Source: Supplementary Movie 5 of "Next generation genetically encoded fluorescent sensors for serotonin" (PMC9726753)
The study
The authors build fluorescent sensors for serotonin (5-HT) by replacing the third intracellular loop of the human 5-HT1A receptor with circularly permuted GFP, and test them in cultured cells, brain slices and mice.

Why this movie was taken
It is part of the basic testing of one variant, which carries a point mutation (D116N) in the serotonin binding pocket, at different 5-HT doses. Living HEK293 cells transfected with this variant are filmed in one green fluorescence channel, single panel. Green is the sensor itself; its brightness is the readout for serotonin binding. 5-HT (1600 µM, a high dose) is applied once to the bath; a green "5-HT" label printed in the frames indicates the application. Scale bar 10 µm. Timing is uncertain: the movie description says 91 frames per second and 5 s, but the methods for HEK cell imaging give 1 frame per second for 2 min, which fits the 114 frames better. No clock is seen in the first and last frames.

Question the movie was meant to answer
Does the sensor's fluorescence respond to this dose of serotonin, and if so how and where in the cells?

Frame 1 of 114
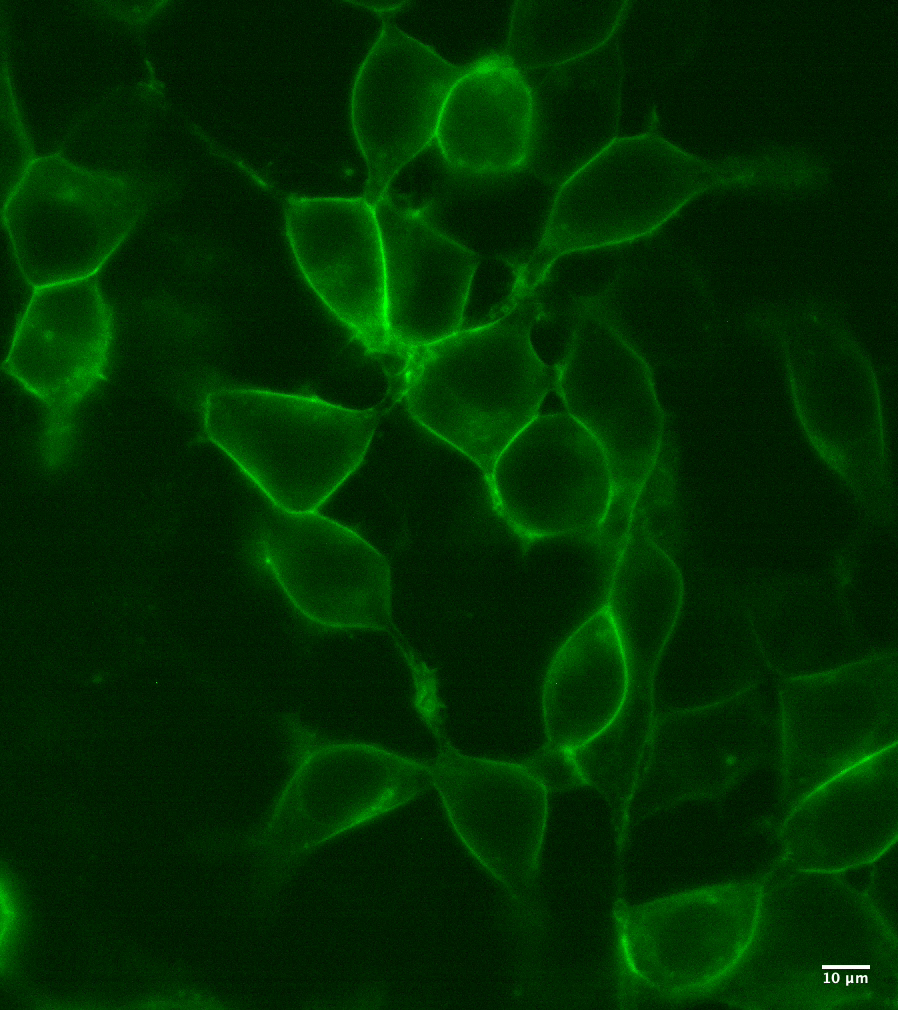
These HEK293 cells are resting, with no serotonin label in view, and they carry the sensor mainly at the plasma membrane, where it would meet serotonin from the bath. The sensor outlines each cell and marks its thin processes. It is strongest where two cells press together, probably because two membranes lie side by side there, so that brightness need not mean more binding. Fainter patches inside some cells are probably receptor in the ER and Golgi on its way to the surface, plus some out-of-focus membrane. Cells differ in brightness, as expected when transfection gives each a different dose of the gene.

The sensor is a 5-HT1A receptor whose third intracellular loop is replaced by circularly permuted GFP. Normally, serotonin binding shifts the transmembrane helices, which alters the chromophore's surroundings and its brightness. In aminergic receptors, Asp116 is known to form a salt bridge with the ligand's amine; D116N removes that charge and, in other work on 5-HT1A, greatly weakens serotonin binding. The 1600 µM dose therefore asks whether excess ligand can still drive the switch. The visible outlines show that the mutant folds, reaches the surface and has measurable baseline fluorescence, so either an increase or a decrease could be detected.

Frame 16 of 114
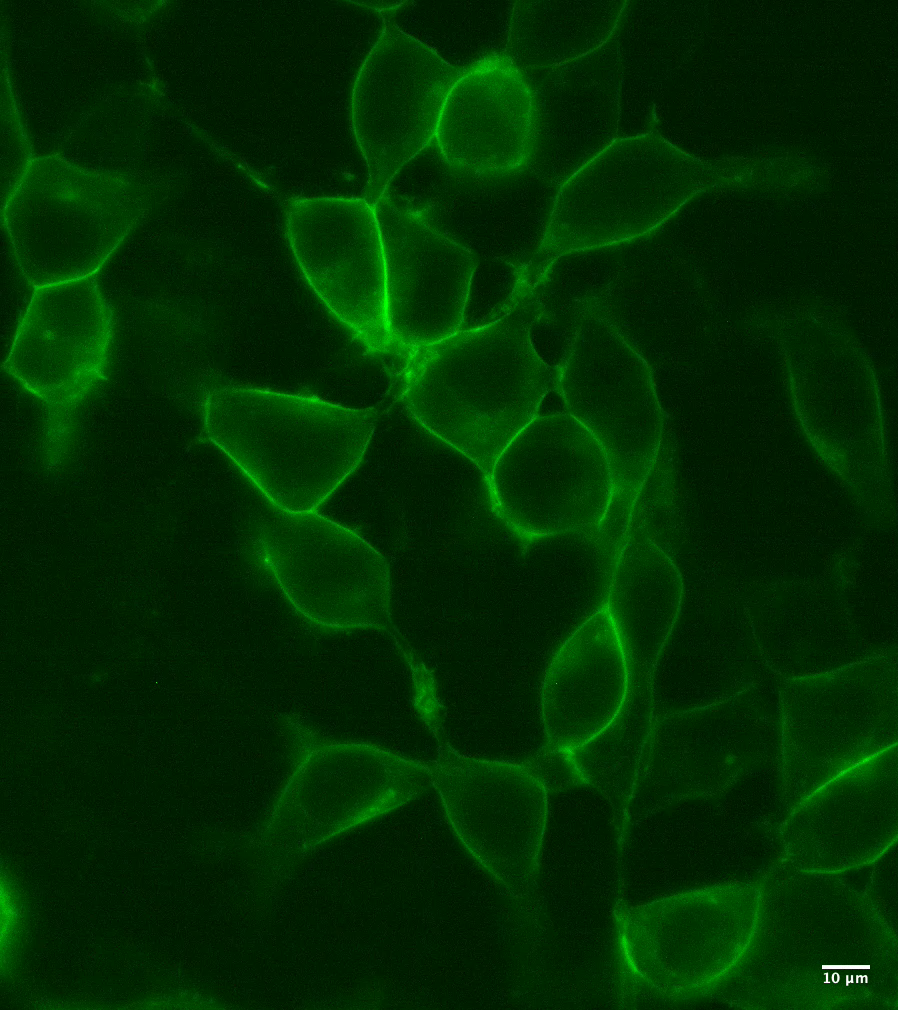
The sensor holds a steady resting baseline: no serotonin label has appeared, and neither the surface outlines nor the bright contacts between neighbouring cells gain or lose signal beyond the flicker between frames. The D116N receptor therefore stays in its unstimulated, measurably fluorescent state, with little bleaching so far. Its distribution is also stable, with the plasma membrane still dominant and the same faint internal pools. Any delivery or internalisation of receptor is too slow or too balanced to show here.

The cells remain attached, with only slight shifts of a few margins and thin processes, probably ordinary cytoskeletal motion. Such movement is easier to explain over about 15 s than over a fraction of a second, so it weakly favours the 1 frame per second timing. This steadiness gives a reference for serotonin: a binding-driven change should appear along membranes across many cells, rather than at one moving edge.

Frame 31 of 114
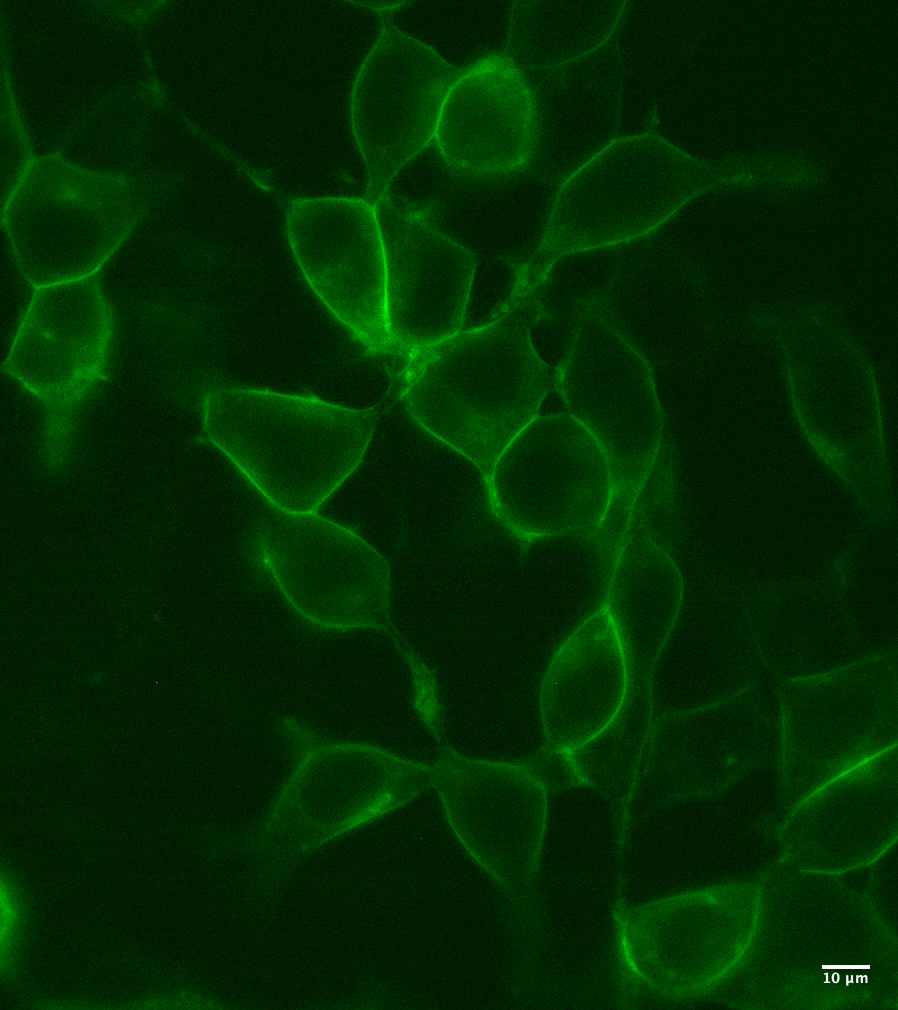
The sensor starts to dim at the cell surface before any serotonin label appears. The membranes hold within about 2% until roughly frame 22, then lose about 15% by frame 31, while the clearest perinuclear patches lose only about 5%. The loss has a start, affects outlines and contacts across the field, and takes most from the surface pool.

Bleaching is a poor explanation: it should have run from the first frame and hit both pools alike. Defocus is probably a minor part, because outlines broaden only slightly and no patch gains light in return. A little serotonin reaching the cells ahead of the label could do this, since only surface receptor would meet it at once, but a change in the bath solution is also possible and nothing here reports either. The receptor stays mainly on the surface, with no new internal puncta to suggest internalisation. The later serotonin response must be judged from this lowered level.

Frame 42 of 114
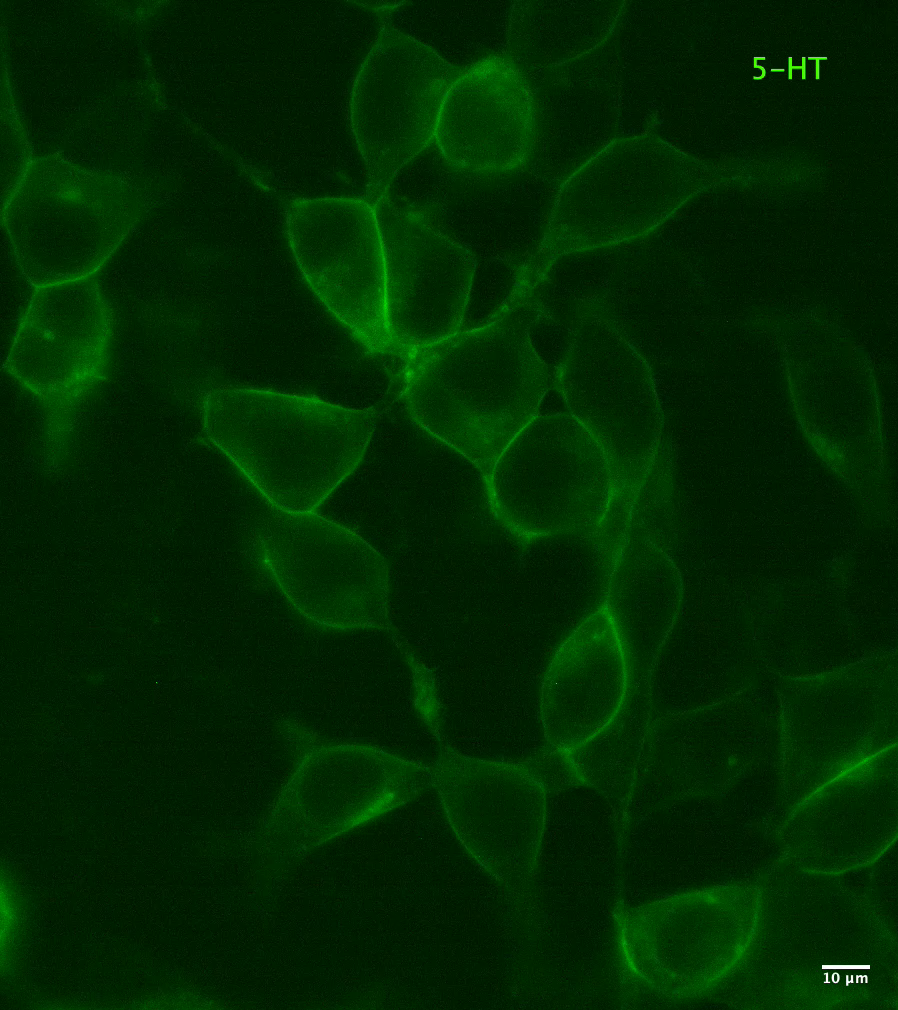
The sensor dims at the plasma membrane as the serotonin label appears at frame 40, in what looks like a ligand response. The earlier sag has stopped, and surface signal is flat from about frame 33 to 39. It then loses about a fifth by frame 42, in cell outlines, shared contacts and thin processes across the field. Perinuclear patches lose only about 6%, as expected if serotonin, which crosses membranes poorly, mostly reaches surface receptors first.

The likely mechanism is that serotonin shifts the receptor's helices, moving the attached circularly permuted GFP into a dimmer state. D116N would then weaken binding without abolishing the switch at this dose. The GFP faces the cytosol, so direct quenching by the bath is less likely. A focus shift during application could contribute only a little, because cell margins barely move and the outlines hardly broaden. No new puncta appear, so receptor internalisation does not explain the loss.

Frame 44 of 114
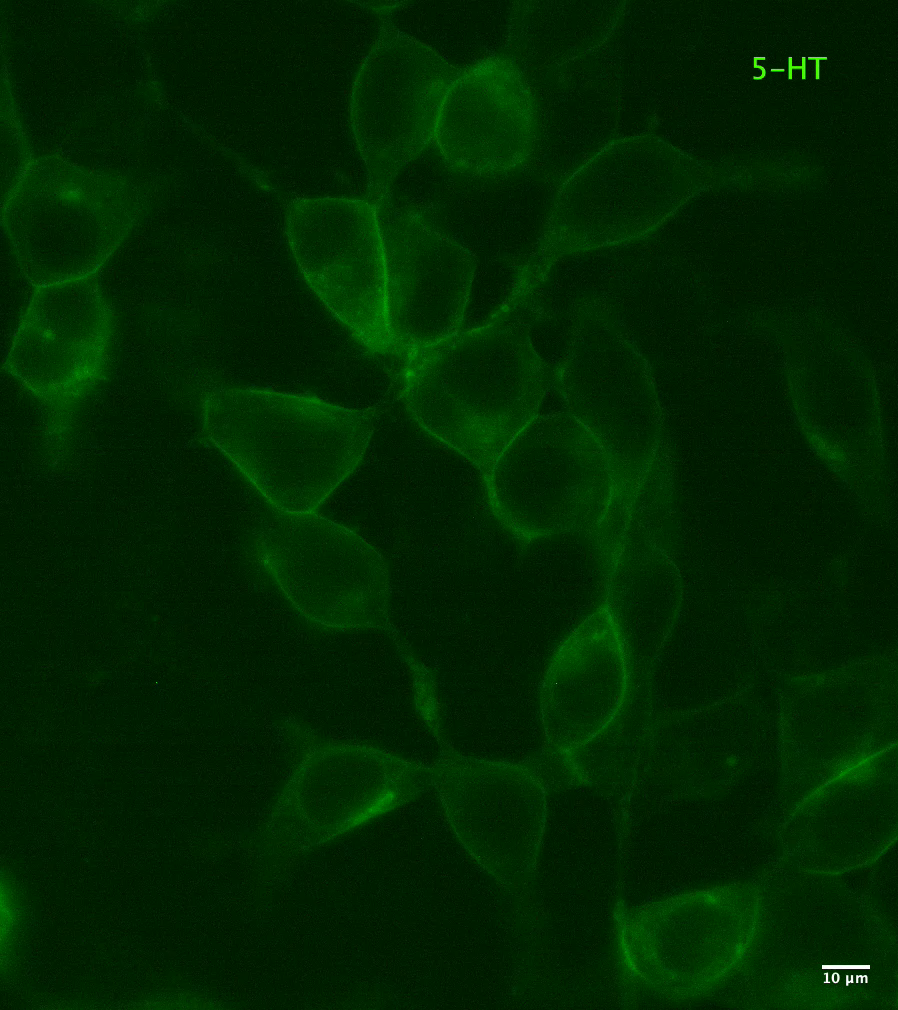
The D116N sensor keeps dimming at the plasma membrane, so the fall after serotonin is still developing. Over these two frames, free edges and cell-cell contacts fade stepwise, including the bright contact in the central pair, while perinuclear patches and small internal spots hold nearly constant and now stand out more. Bleaching or a general loss of signal should have dimmed both pools. Cytosolic acidification should have too, since ER and Golgi receptors also expose their GFP to the cytosol. The pattern instead fits serotonin reaching surface receptors first.

The gradual fall probably follows serotonin mixing through the bath: a weakened pocket would fill further as the local concentration rises. Mixing over seconds also favours the 1 frame per second timing. Thin outlines soften slightly, so defocus may add to their loss, but margins stay in place. With no new puncta, internalisation still seems unlikely.

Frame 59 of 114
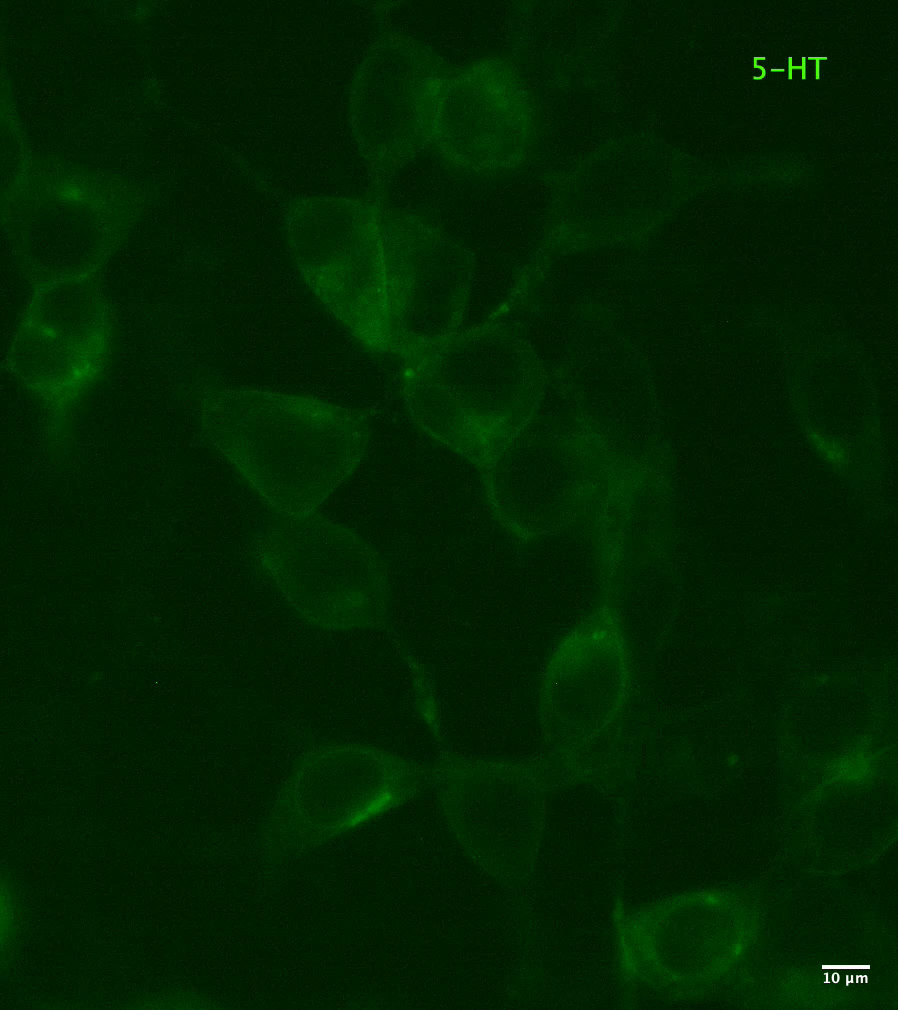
The D116N sensor completes most of its fall and settles into a dim state while serotonin stays in the bath. Plasma membrane signal drops steeply until about frame 51, then slows, ending at about a third of its level just before the label. Different parts of the field reach the halfway point within about one frame of each other, so serotonin reaches the cells almost together. Free edges almost vanish in several cells, and the central contact remains only as a faint line. This slowing fits receptors approaching a binding equilibrium as mixing finishes. The dose probably occupies most of the weakened pockets, but one dose cannot prove saturation.

Perinuclear patches and spots lose much less, typically a little over a tenth in this interval, so the cells now appear lit from within: the dim surface unmasks receptor that serotonin has probably not reached. In one pair a perinuclear patch beside the contact now outshines it, but the contact still crosses as a thin line, so the patch was uncovered rather than formed by blurring. The lack of recovery fits continued ligand exposure, and no accumulation of new puncta suggests mass internalisation. Washout would test reversibility.

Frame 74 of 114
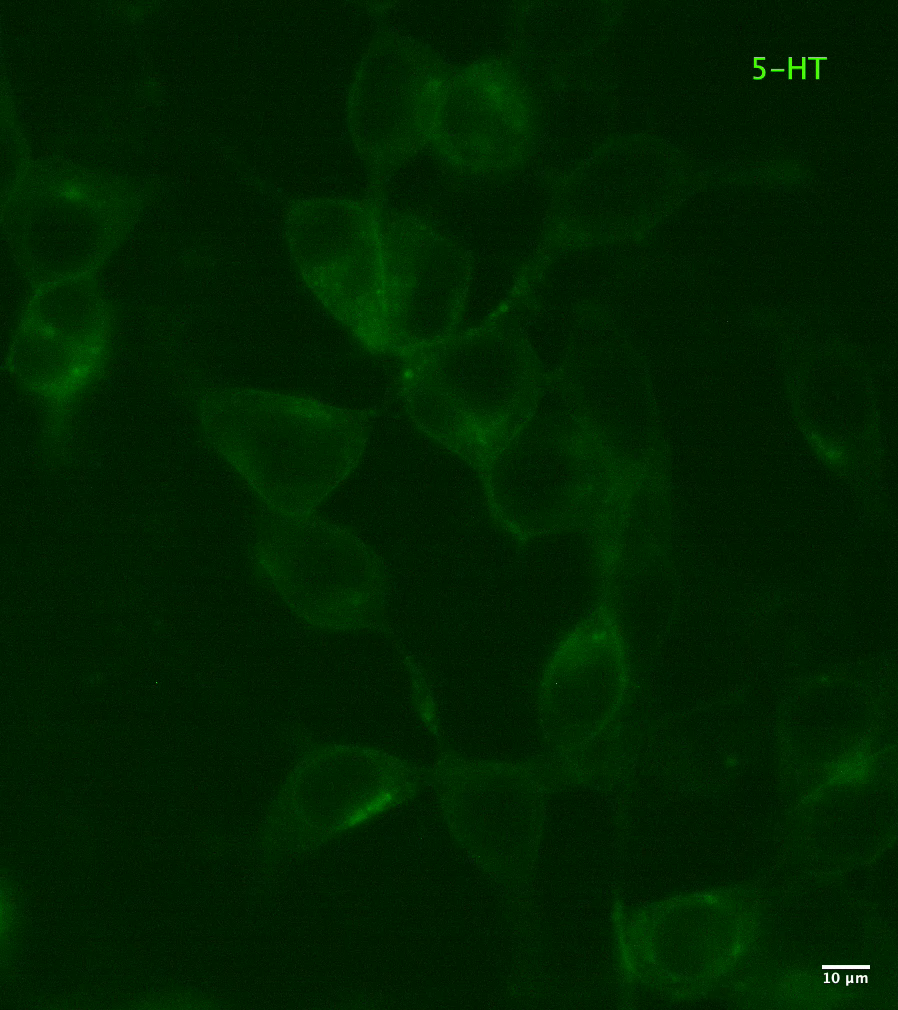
The D116N sensor stays in its dim state, so the fall has reached a plateau while serotonin remains in the bath. Free edges and cell contacts show no rebound and no second drop; they lose only about 8% more, and the central contact keeps the same height and width above its surroundings. This persistence fits a binding equilibrium in which serotonin keeps leaving and re-entering the weakened pockets while the fraction occupied stays constant. It also argues against a brief disturbance from adding the drug.

Internal receptor remains the most prominent pool, but most perinuclear patches weaken by a few percent, and those in the oval cell and its lower neighbour by about a tenth. That is faster than the resting patches faded, so bleaching alone is unlikely; slow serotonin entry or a small drift of the cells could add to it. In the rounded cell at the top of the group, a small ring-like profile becomes visible near its base by about frame 71. It may be a vacuole or a membrane fold entering the focal plane. Across the other cells no new puncta accumulate, and shapes and attachments hold, so toxicity or bulk internalisation is not evident.

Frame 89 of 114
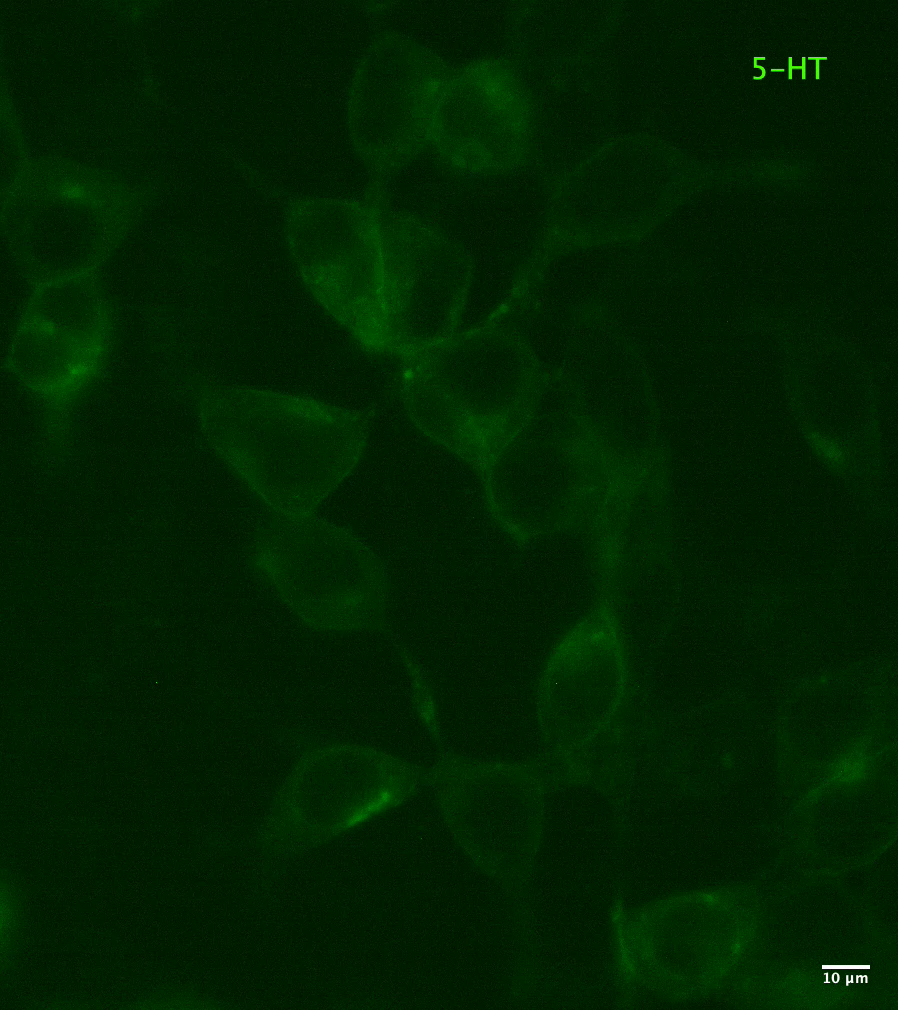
The D116N sensor remains in its dim state with serotonin still present: no rebound or second step appears at free edges or cell contacts. Serotonin-bound receptor therefore shows no visible adaptation on this timescale. Free edges lose about 5% more and the central contact does not weaken, while most perinuclear patches lose about 5-10%. Bleaching does not fit well, because the clearest patches barely faded over the first 20 frames. Serotonin slowly entering the cells would dim this receptor, and a mild cytosolic pH change or the small drift of the cells could look similar; the movie cannot separate these.

The bright spots at the central junction and along the beaded process were present before, and the beads shift only slightly, so they do not indicate new endocytosis. The rounded cell keeps the ring near its base, and one spot beside it begins to stand out, which could be a local vesicle or a fold moving into focus. In other GPCR-based sensors, replacing the third intracellular loop usually weakens G-protein and arrestin coupling; that probably helps keep receptor at the surface here, but this movie does not test coupling. The cells stay attached and keep their shapes, with no visible sign of damage from the high dose.

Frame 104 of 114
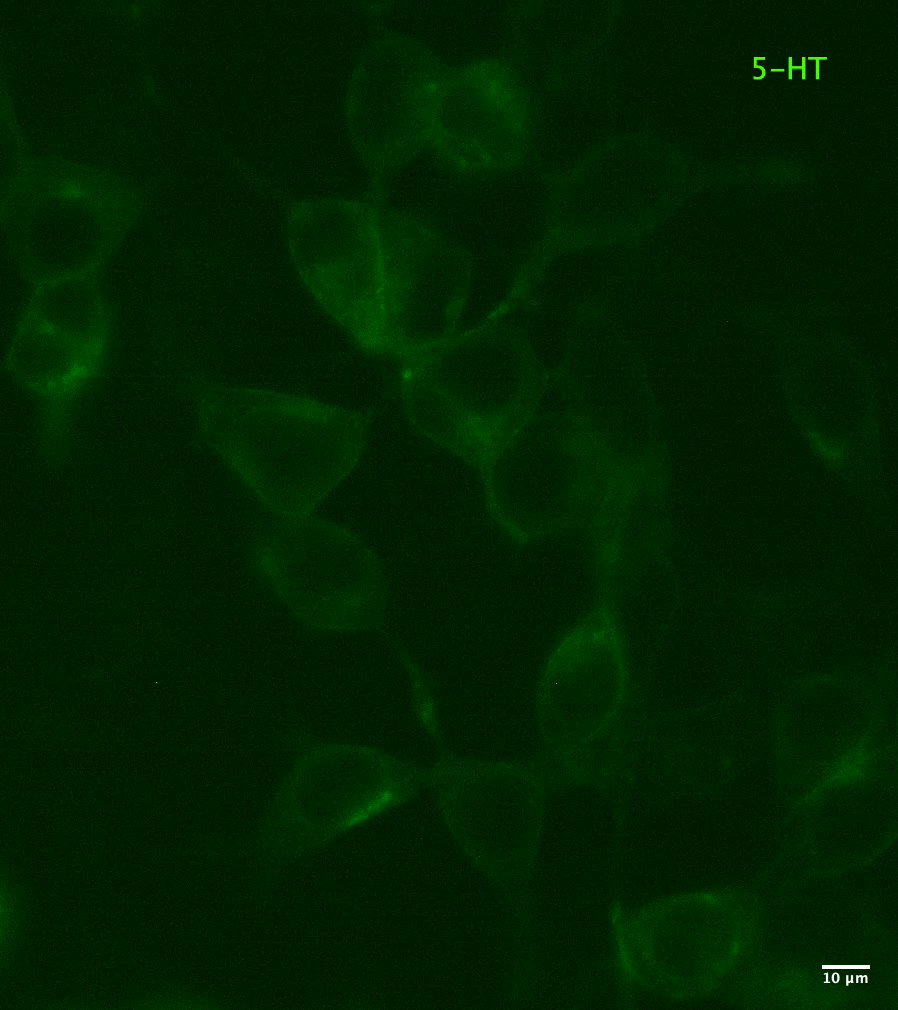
The D116N sensor did not visibly leave its dim state over these 15 frames: free edges and cell contacts neither recover nor drop again while serotonin remains in the bath. The central pair's contact is unchanged, and the free edges lose only about 5% more. The steady level suggests that receptor occupancy stays balanced. Perinuclear patches keep sagging slightly more than the edges, which could be slow serotonin entry or drift.

The faint membrane signal that remains may come from bound sensor that is dim rather than fully dark, from a fraction still unbound, or from out-of-focus light; one dose cannot separate these. In the rounded cell, two spots beside the ring near its base gain brightness against their surroundings. They could be vesicles carrying receptor or membrane folds moving into the focal plane, and a single cell cannot tell these apart. The beads along the thin process shift and blur slightly, and across the other cells no new puncta build up, so internalisation still does not explain the sustained loss.

